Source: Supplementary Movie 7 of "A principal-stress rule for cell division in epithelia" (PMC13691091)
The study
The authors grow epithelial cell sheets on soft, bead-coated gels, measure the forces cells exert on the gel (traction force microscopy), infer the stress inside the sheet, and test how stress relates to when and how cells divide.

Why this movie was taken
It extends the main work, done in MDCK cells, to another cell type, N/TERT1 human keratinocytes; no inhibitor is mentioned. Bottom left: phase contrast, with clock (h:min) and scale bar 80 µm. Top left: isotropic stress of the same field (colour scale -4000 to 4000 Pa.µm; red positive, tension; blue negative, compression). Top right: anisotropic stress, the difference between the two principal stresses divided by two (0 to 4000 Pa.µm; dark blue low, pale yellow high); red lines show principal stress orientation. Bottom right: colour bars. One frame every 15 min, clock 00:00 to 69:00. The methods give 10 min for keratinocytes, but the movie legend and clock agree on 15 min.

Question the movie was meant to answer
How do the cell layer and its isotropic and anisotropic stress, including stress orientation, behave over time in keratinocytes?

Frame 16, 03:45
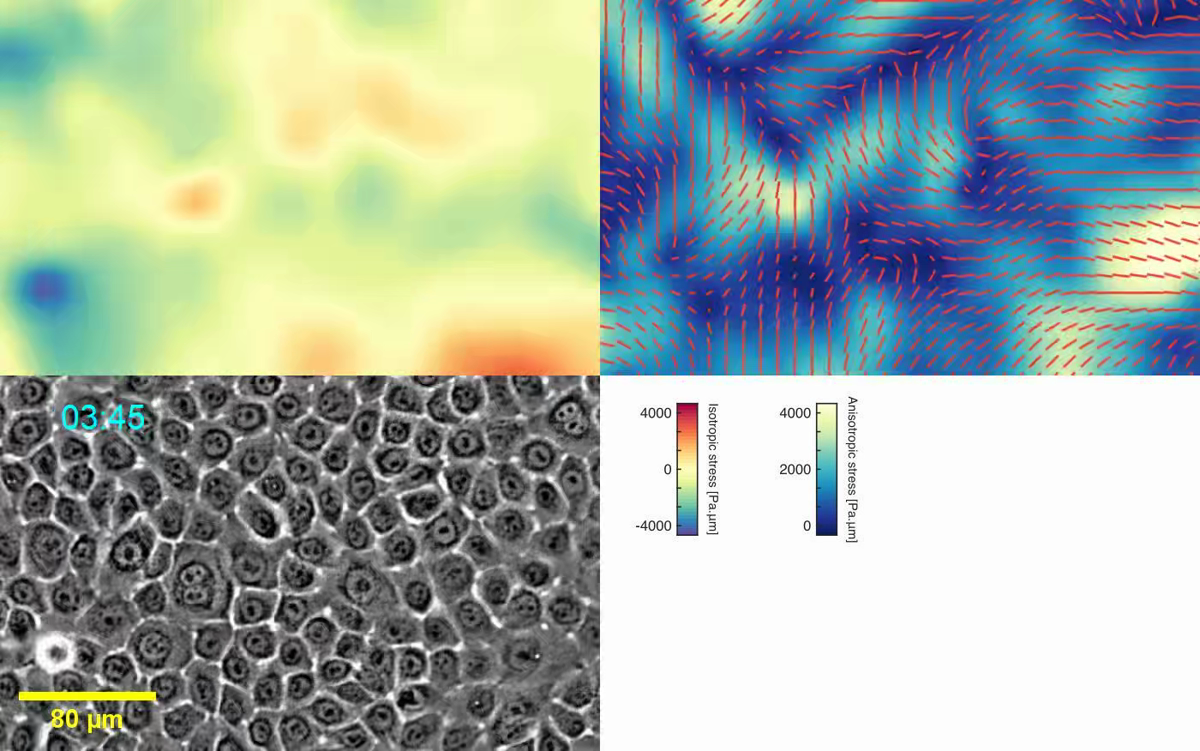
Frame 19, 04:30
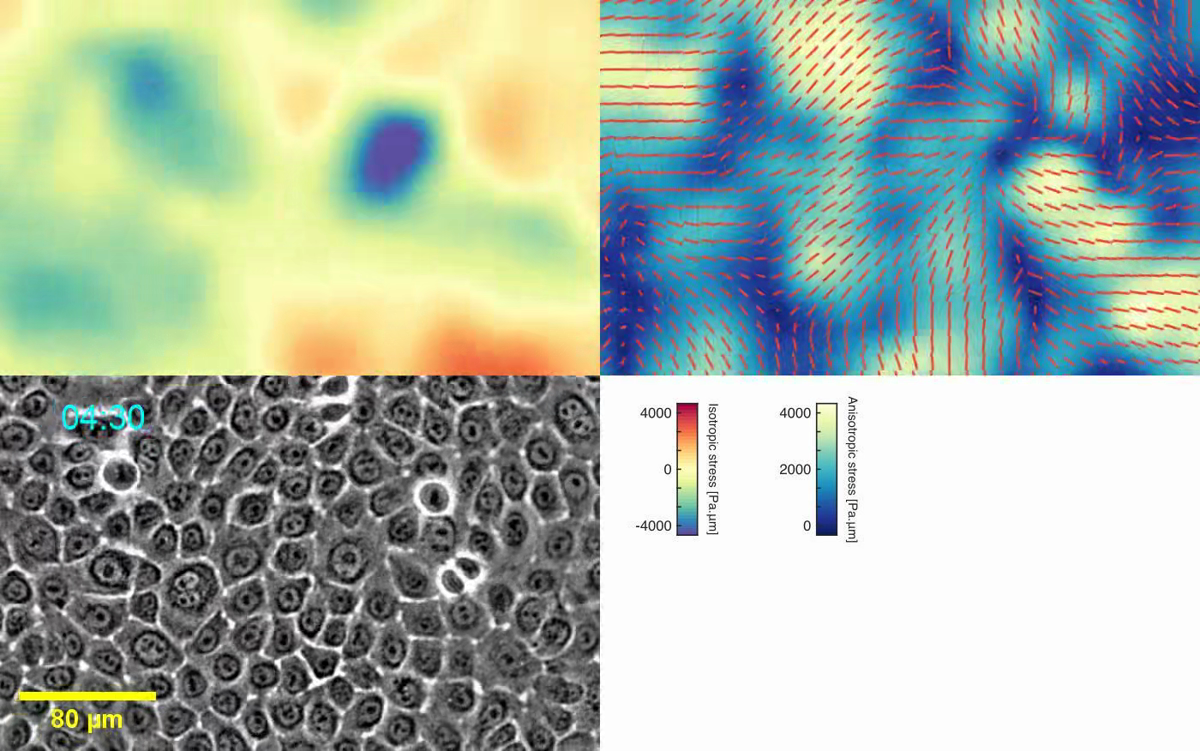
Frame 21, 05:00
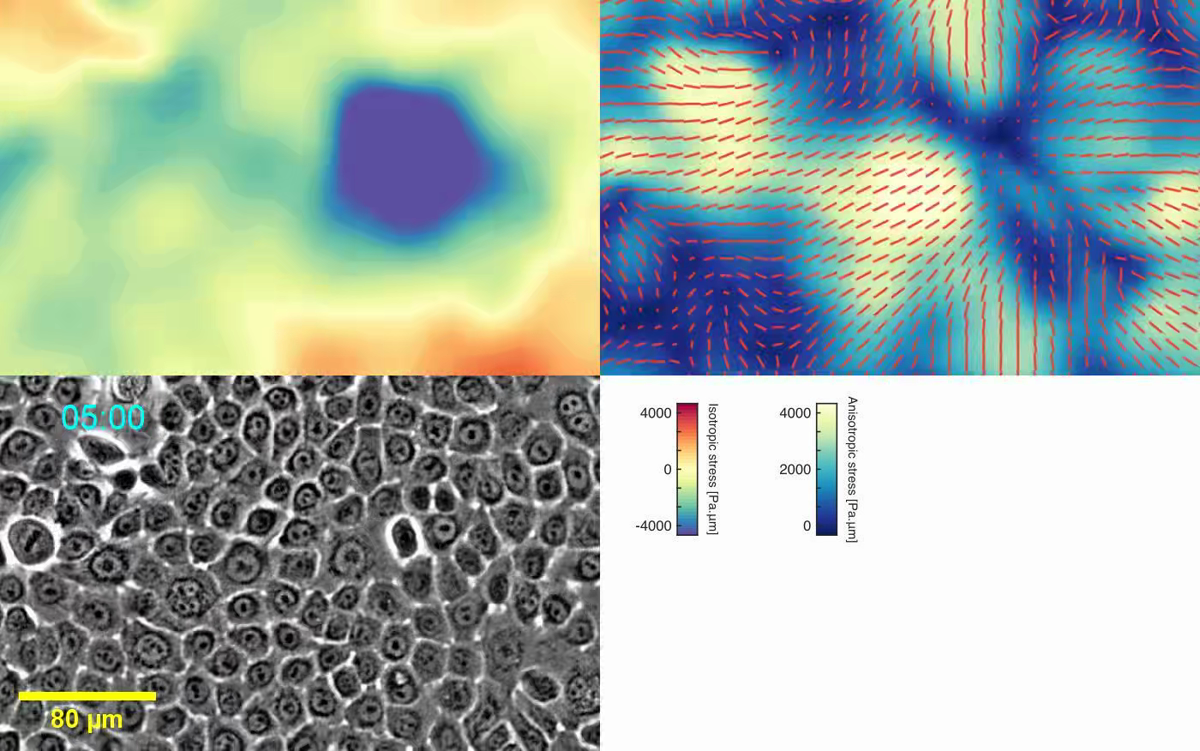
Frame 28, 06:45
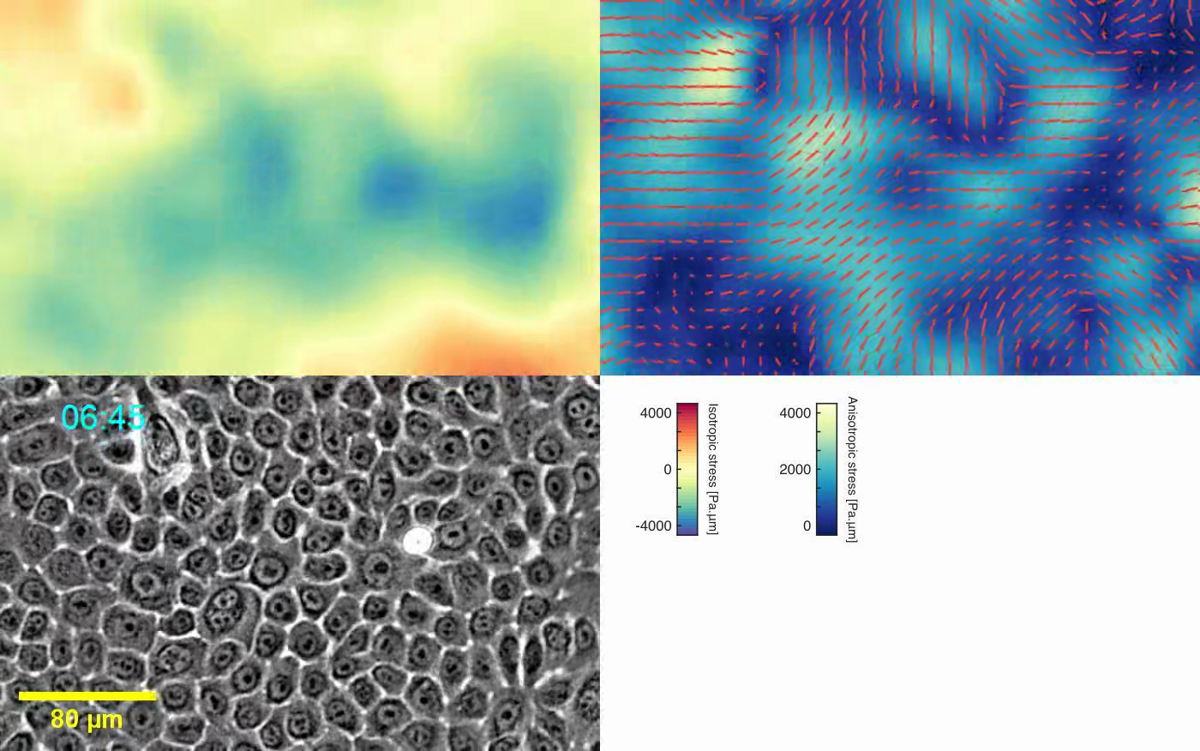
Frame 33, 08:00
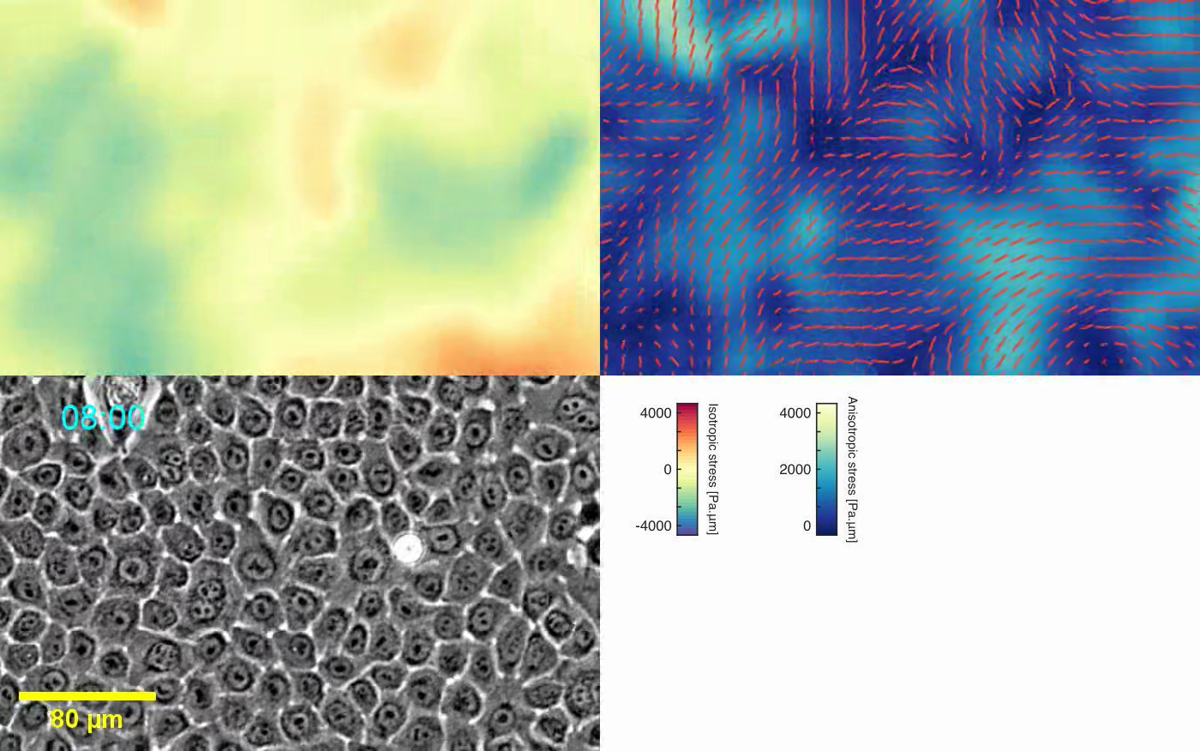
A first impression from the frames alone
Tension keeps returning to the place of one apparently multinucleated cell for about 65 hours. A small tension and anisotropy focus lies at this group at 03:45. Weaker anisotropy foci recur near the same place at 07:45-11:45, the strong dipole stands there at 13:45-17:30, mild tension covers it from about 21:30 to 65:00, and the last small tension focus at 69:00 is again beside it. A cell with several nuclear bodies is seen there early and late and appears not to divide. The notes treat these as separate episodes. Together they suggest a non-dividing, possibly multinucleated or polyploid cell that repeatedly acts as a mechanical hub. The later compact daughters nearby, or a local difference in the gel, could also hold the focus. The recurrence is seen; cell identity throughout and its causal role are inference.

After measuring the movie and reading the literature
Tension lingers at one immobile two-nucleus cell
In one film of a crowded sheet of human skin cells, inferred tension sat for about 7 hours on one flat cell with two nuclei and later returned around it and a large neighbour, but only 1 of the 4 apparent two-nucleus cells measured showed this, so having two nuclei does not explain it.

What could not be tested comes first. There are no bead images, stains or ablation. After frame 48 the cell barely moves, so cell and gel cannot be separated. While it did move, no tension focus followed it. Cause is therefore untested.

The cell itself is real and easy to follow: a flat keratinocyte with two nuclei, tracked from frame 5 to 277 and not seen to divide.

The stress maps were decoded from their colour bars. One strong event stands out. From frame 49 to 78 (12:00 to 19:15) the cell lies in tension, averaging +1563 Pa.µm in frames 56-63 against a field mean of -577, with anisotropy near the top of the scale. The contour fits the cell closely at frames 52-64, and the stress axis runs NE-SW. That resembles a contractile cell.

The rest of the 65-hour story is weaker. The 03:45 focus is on the cell but exceeds one standard deviation in a single frame. From 06:00 to 11:30 the cell is mostly compressed. At 21:30 the focus is on a large neighbour to the north-east, and the binucleate cell is below the field mean until about 23:45. Modest tension then returns, late on covering both cells, while anisotropy at the cell falls well below the field.

Other cells speak against the hub reading. Of 4 apparent binucleate cells, 1 is in tension; the others average percentiles of 0.18, 0.40 and 0.27. Of 3 large-nucleus cells, only the adjacent one shares it. The numbers are tiny, and two of the controls are imperfect: one near the edge, one possibly paired daughters.

Long-lived tension is also common. After frame 48 the whole map still correlates 0.72 after 12 h and 0.55 after 24 h, and three regions stay in the top tenth for over half the time. Such sites also occur in the 2 other movies measured. I infer that most of the persistence is a slowly changing pattern in a nearly static layer. Against this, the focus vanished and moved at 87-97, its early outline fits the cell, and one other binucleate has persistently high anisotropy without tension (0.88). A bead-reference error could also persist, though the focal spot carried no tension on average in frames 5-39.

I found no account of this cell in the paper's text, the supplementary figures viewed (S3, S13) or the review file. The nearest work opened describes preexisting stress centres in HaCaT sheets. What is left is one unexplained N/TERT1 case.

Conclusion: recurrence partly confirmed; the multinucleate-hub reading is not supported.

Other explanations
1. This cell, or its patch with the NE cell, is a real long-lived contractile centre because it is flat, spread and immobile (about 22%). For: contour fit, return after 99. Against: mostly compressive at 25-47, loss at 87-97, low anisotropy after about frame 180. Spread area was not measured.
2. Fixed gel, bead or reference-image error (about 15%). For: cell and focus cannot be separated from the gel after 48; one tension region near the lower right edge persists in both the early and late parts of the movie. Against, at the focal spot: it averages z -0.34 in frames 5-24 and -0.93 in 25-39, and the focus comes, goes and shifts. A late local bead change is not excluded.
3. Binucleate or polyploid state makes a cell a tension hub (about 3%). For: 1 of 4 cells. Against: the other three at 0.18-0.40. The top-right one is near the field edge and the right one may be paired daughters, so the firm contrast is 1 against 1 or 2.
4. Early following of the moving cell: frames 5-47, tension z -0.46 with the cell, -0.59 at the fixed spot; anisotropy 0.55 and 0.46. A negligible difference, with no focus to follow.
5. Pressure from an adjacent division: none seen in sampled frames 50-74; not a full division count.

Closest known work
PMC9371707 (opened, passages only) is nearest: in confluent quiescent HaCaT keratinocytes, TFM and monolayer stress microscopy show preexisting local traction sites ('stress centers') that serum amplifies. Same: local force centres in a confluent keratinocyte sheet. Differs: serum stimulation, another line, no link to binucleate cells in the passages read. Left as new: only one N/TERT1 case with a visible binucleate cell under the focus, cause unknown.
PMC3585344 (opened, passages only): rugged stress landscapes in monolayers; edge artefacts mostly confined near the optical edge. Same: stress heterogeneity. Differs: methods validation.
PMC13691091 (source, opened): persistent anisotropy in dense MDCK; no single-cell account found.
PMC3004957 (not opened, abstract opening only): mitosis block and endoreplication in differentiating human epidermis; no force in what was read.
Searches on binucleate, multinucleate or polyploid cells with traction or monolayer stress gave no match among titles and openings.

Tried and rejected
Cell-following against gel-fixed test, frames 5-47: no focus in either frame, uninformative for later. Focus-to-cell offset: within about 10 µm at frames 44-84, then jumps, but the cell hardly moves, so it cannot separate cell from gel. Field and cell motion correlate (dx 0.75, dy 0.33), so stage drift and tissue flow are not separated. Early tracking is weaker (match 0.4 at frame 5, 0.5 at frames 8 and 22), though the cell is recognisable in the crops. Whole-field stress jumps near frames 125, 165 and 266 were not read as biology. A check failed on a script error and was rerun as; the file listing in a check is wrong (formatting error) and unused.

